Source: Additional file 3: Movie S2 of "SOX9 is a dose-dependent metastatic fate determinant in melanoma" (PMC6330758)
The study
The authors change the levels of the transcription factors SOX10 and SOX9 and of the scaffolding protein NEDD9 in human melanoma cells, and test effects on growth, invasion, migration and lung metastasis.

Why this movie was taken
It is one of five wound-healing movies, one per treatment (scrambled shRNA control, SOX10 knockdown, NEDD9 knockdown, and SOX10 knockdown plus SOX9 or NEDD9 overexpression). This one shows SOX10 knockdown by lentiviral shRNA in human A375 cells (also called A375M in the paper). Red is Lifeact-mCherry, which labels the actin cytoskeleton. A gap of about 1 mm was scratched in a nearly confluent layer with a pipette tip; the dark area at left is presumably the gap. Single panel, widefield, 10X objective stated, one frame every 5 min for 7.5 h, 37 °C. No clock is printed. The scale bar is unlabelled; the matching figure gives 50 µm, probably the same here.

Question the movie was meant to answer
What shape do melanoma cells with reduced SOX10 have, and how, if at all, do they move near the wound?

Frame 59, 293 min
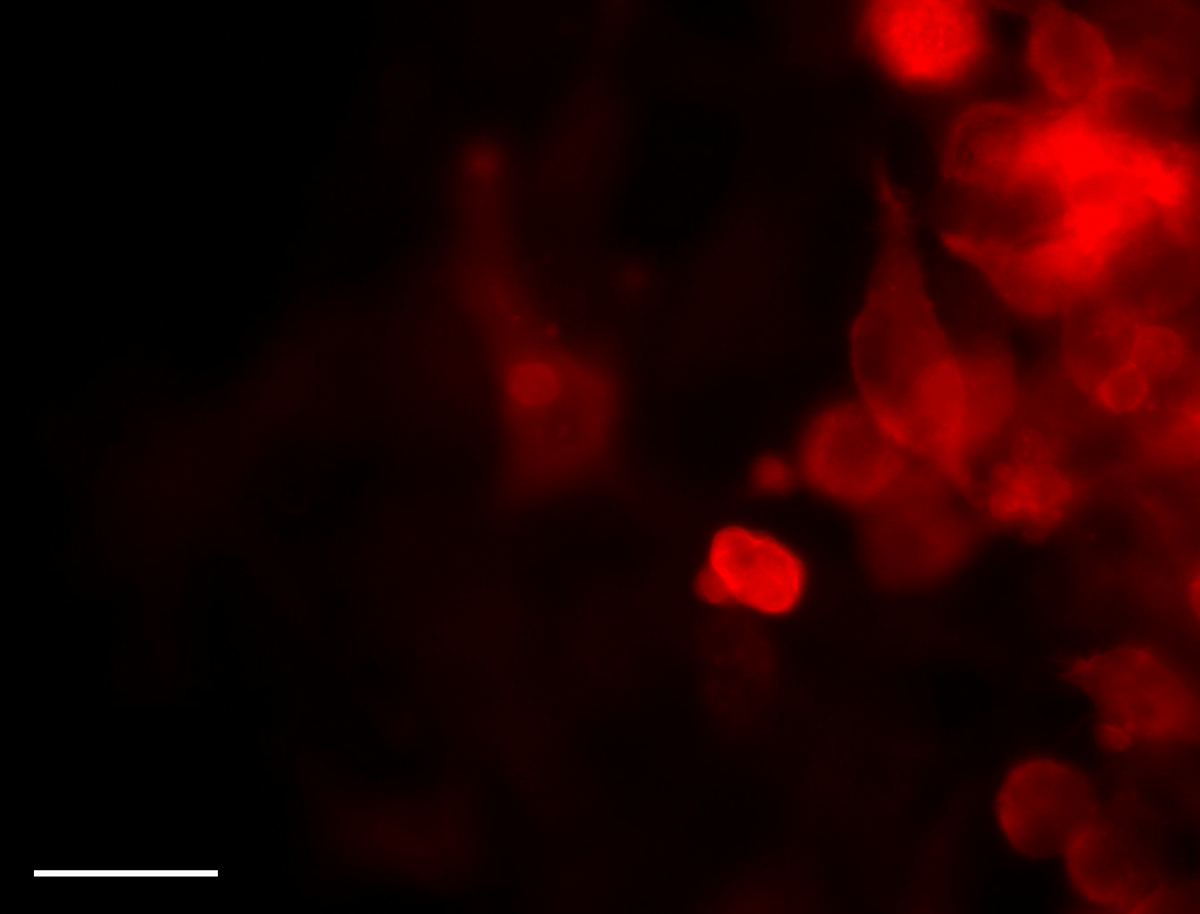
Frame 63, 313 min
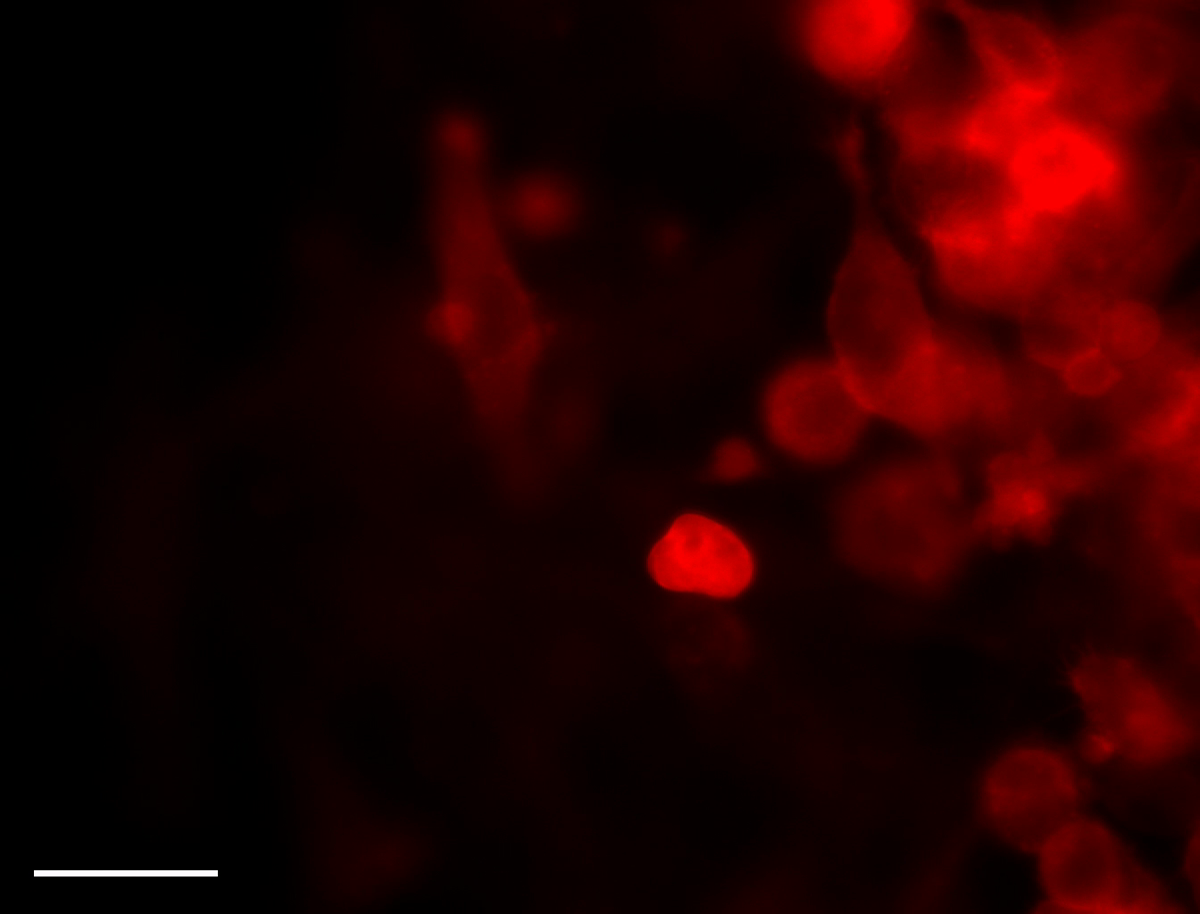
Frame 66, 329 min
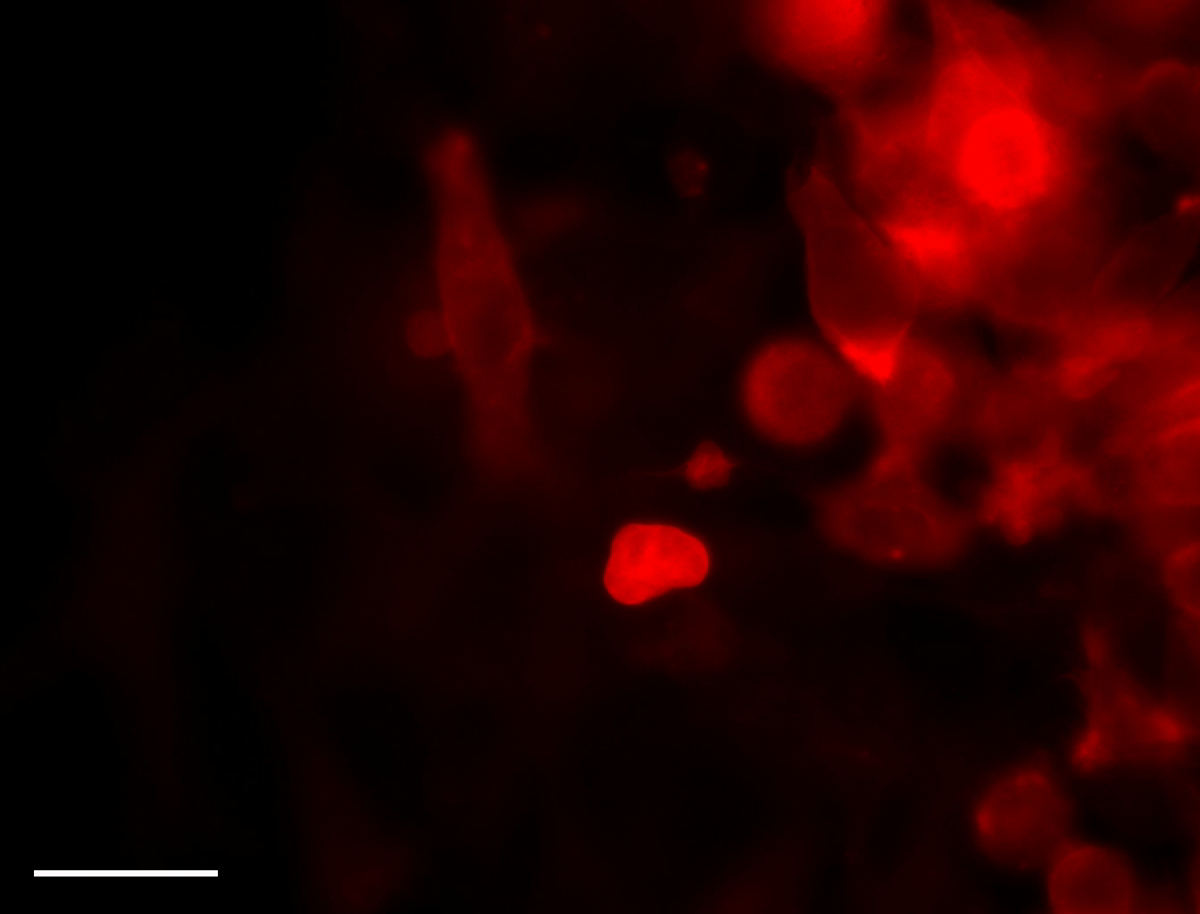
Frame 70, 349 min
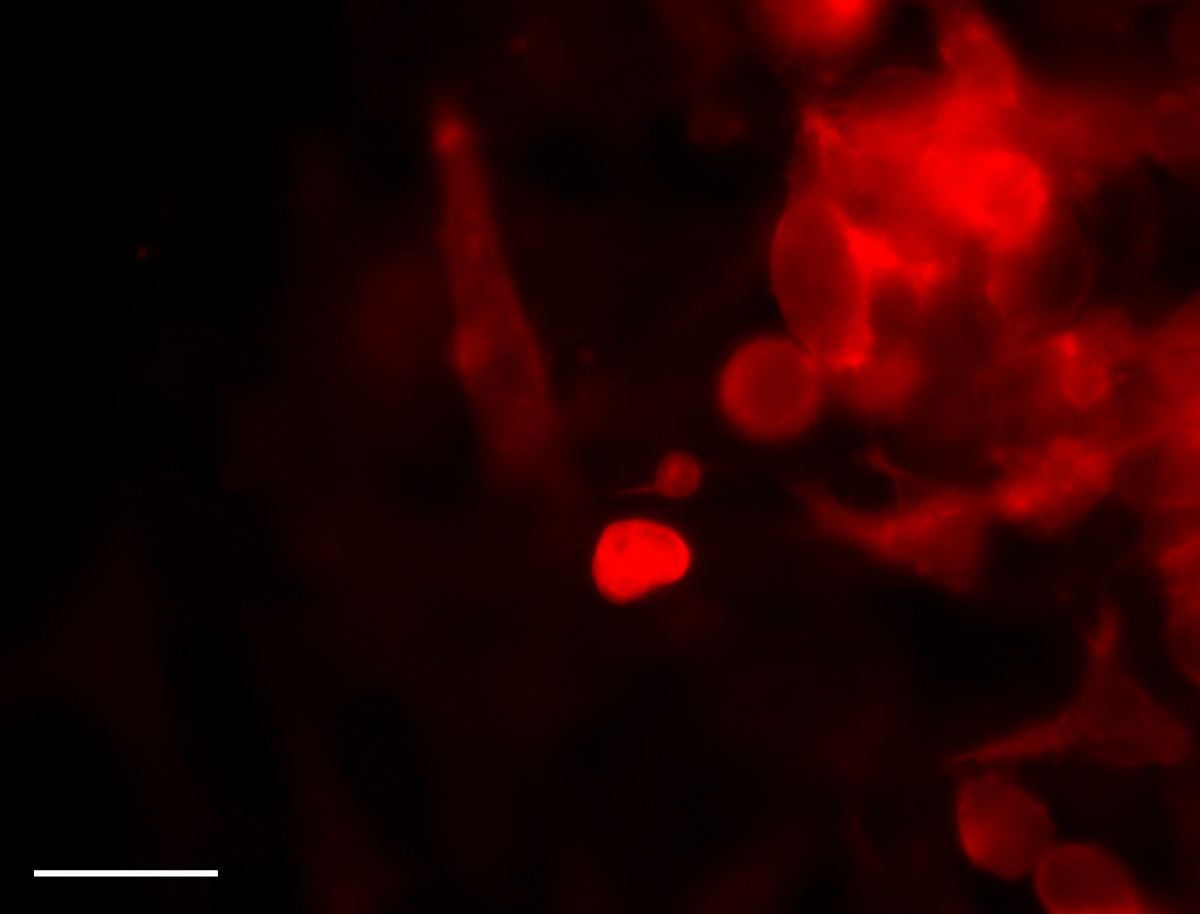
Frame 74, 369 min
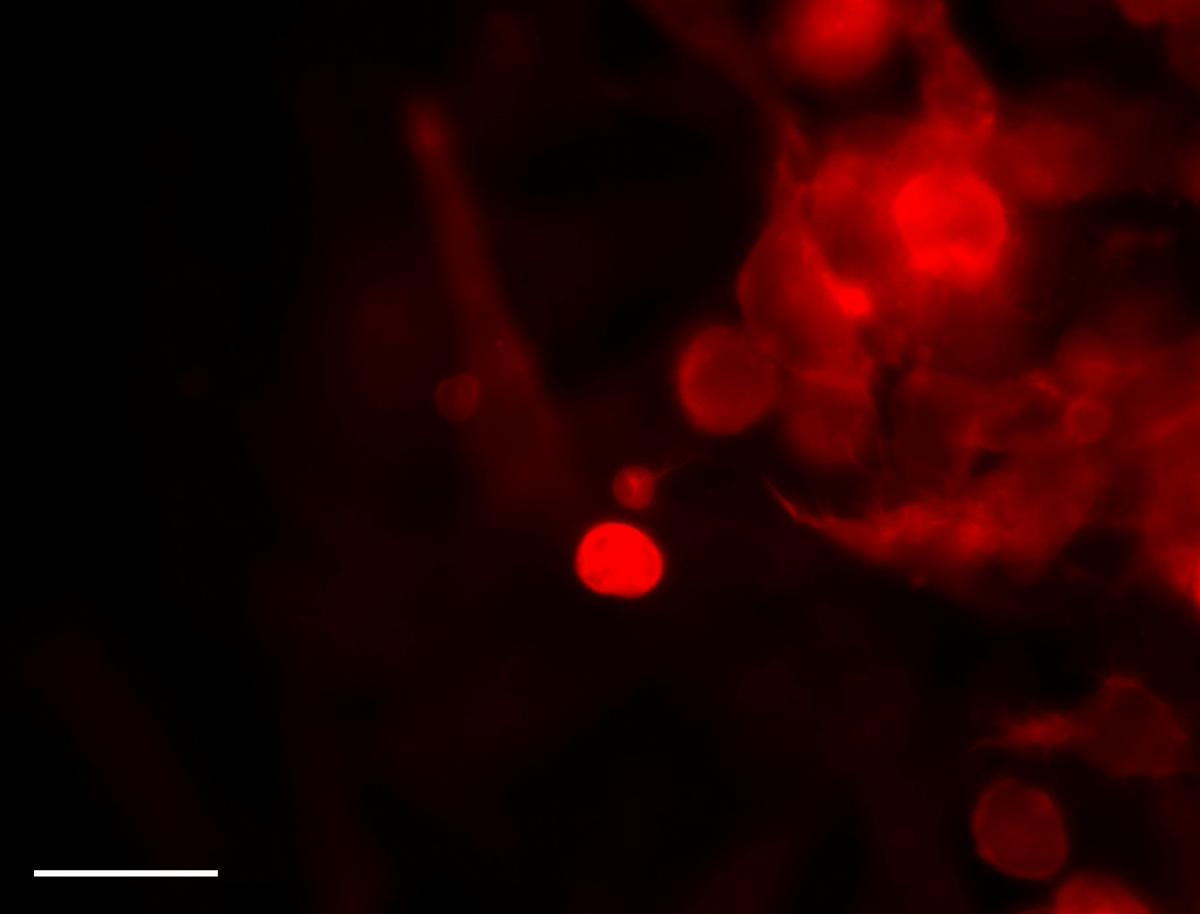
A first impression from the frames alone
Three unlike, apparently separate bodies move gapward at nearly the same speed, as if carried by an unseen layer. Seen: from 293 to 369 min the smooth cell, the knob and the round cell each move roughly 35 µm gapward (about 0.5 µm/min if the bar is 50 µm). None spreads or keeps a clear leading lamellipodium. The round cell low at the margin and the dim spindle move much less, so whole-field drift does not explain this. Inference: equal speeds in bodies of different size and shape suit passive transport on flat, defocused cells better than three independent amoeboid crawlers. The speed is close to that of the faint sheet earlier in the movie. If so, part of the apparent motility of rounded SOX10-depleted cells would not be their own. Short-interval speeds differ (the smooth cell outpaced the faint cell beneath it at 329 min), so simple carrying is not proven.

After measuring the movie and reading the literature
Rounded melanoma cells advance with the wound margin
In one movie, two rounded SOX10-depleted melanoma cells and a small knob each moved about 36 µm toward the wound in 76 minutes, but much of the upper cell margin moved at a similar rate and the three did not move in step, so carrying by a shared hidden layer was not shown.

The first reader saw three unlike bodies at a SOX10-depleted melanoma margin advance at nearly one speed and suspected an unseen layer carried them. What decides that, optical sections or an arrested lower layer, does not exist for this movie. The test that could be run, step-by-step correlation, came out against a common carrier.

The movement itself is real. From 293 to 369 min the bright cell, knob and round cell moved 36, 37 and about 35 µm gapward, while a round cell lower down moved 7 µm. Drift cannot explain it: the lower margin, spindle and distant layer moved at only about 0.1 µm/min.

The equality is less special than it looks. Upper-margin texture moved at 0.46 µm/min and another round cell went 30 µm. At 10 min, steps of the three pairs correlate at -0.06, -0.69 and 0.01, and the bright-knob offset opened to 15 µm and closed again.

A dim sheet does exist ahead of the bright cells. Near the bright cell, the only body for which this was measured, it moved gapward at 0.24 µm/min against the cell's 0.52, and a frozen-layer control shows this is not glare. Over frames 30-87 cell and nearby layer correlate at 0.72. But the value is -0.07 in the focal window and 0.25 over frames 36-72, the layer does not reverse on average when the cell does, and the faint cell beneath covered only half the distance. Some drag remains possible; it is not shown.

The bodies part in different ways. By frame 75 the knob, which has a fibre toward the clump, had jumped about 36 µm back. The bright cell became round and drifted back; the round cell went on. Recoil along a stretched tether is the natural reading for the knob, but is inferred.

In the NEDD9-rescue movie three rounded bodies moved the same way as the nearby layer in 19 of 23 intervals, faster in 14 of 23, with inconsistent correlations and no glare control. That is not a repeat of carriage. The other three movies were viewed, not tracked.

The paper reports round cells and amoeboid movement, with speed as distance over time. Fig. 7b has a SOX10 KD median near 4 µm/h, so these bodies are fast outliers. Cell-carried cargo is known from Dictyostelium. What remains is a caution: in a layered margin, displacement alone does not identify crawling.

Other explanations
1. Independent crawling, the paper's amoeboid label: about 28%. For: unlinked steps, speed above the layer, earlier blebbing of the bright cell. Against: the knob (7-9 µm) has fibres and jumps back, unlike a crawler; no leading lamellipodium on any of the 3, though amoeboid cells need none.
2. The clump pushing or pulling its neighbours: about 13%. For: upper margin at the same rate; knob fibre toward the clump. Against: the bright cell lies apart from the clump and reverses while the round cell goes on.
3. One conveyor carrying all three: about 7%. For: equal totals, layer moves the right way. Against: layer at half speed near 1 body and unmeasured near 2, unlinked steps, three different endings.
4. Drift, focus or display artefact: about 2%. Against: fivefold regional differences, every frame pair differs, saturation under 0.1%. Focus changes do limit any claim about height.
The bright cell may also be dying (blebbing, then area from about 6,700 to 5,300 px). There is no death marker, so this is undecided and would fit weak adhesion in any of the above.

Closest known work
PMC6364505 (opened), the nearest: Dictyostelium cells pick up and carry beads, at about 4 µm/min against 5.5 unloaded. Same: adherent motile cells can move passive cargo. Differs: inert beads, amoebae, carriage directly seen. Left as new: only the possibility of this in a layered melanoma margin, which this movie does not establish.
PMC6330758 (opened): source paper, reads the motion as amoeboid.
Abstract openings only, not opened: PMC5847236 (model of cells shoving residents aside), PMC9203807 (HeLa seeded on a Vero monolayer), PMC8423822 and PMC4651903 (amoeboid melanoma migration as the cells' own motility).
No paper on rounded melanoma cells carried by a lower sheet turned up; the search covers titles and abstracts of open papers only.

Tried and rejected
Template tracking of the round cell wandered; circle fitting replaced it. Drift rejected. Block matching recovered a known 17 px shift in 6 of 6 blocks; glare from the bright cell as the source of layer flow rejected in 5 of 5 frozen-layer tests. Correlation of 0.72 not accepted as proof: it is -0.07 in the focal window. My earlier statement that the faint cell below kept pace until frame 65 was wrong; a check shows half the distance from the start. My earlier statement that the layer in the NEDD9 OE movie was usually slower is narrowed to 14 of 23 intervals. Knob jump checked for a tracking swap: nothing at the old site, similar body at the new one; with 5 min between frames identity is likely, not certain.

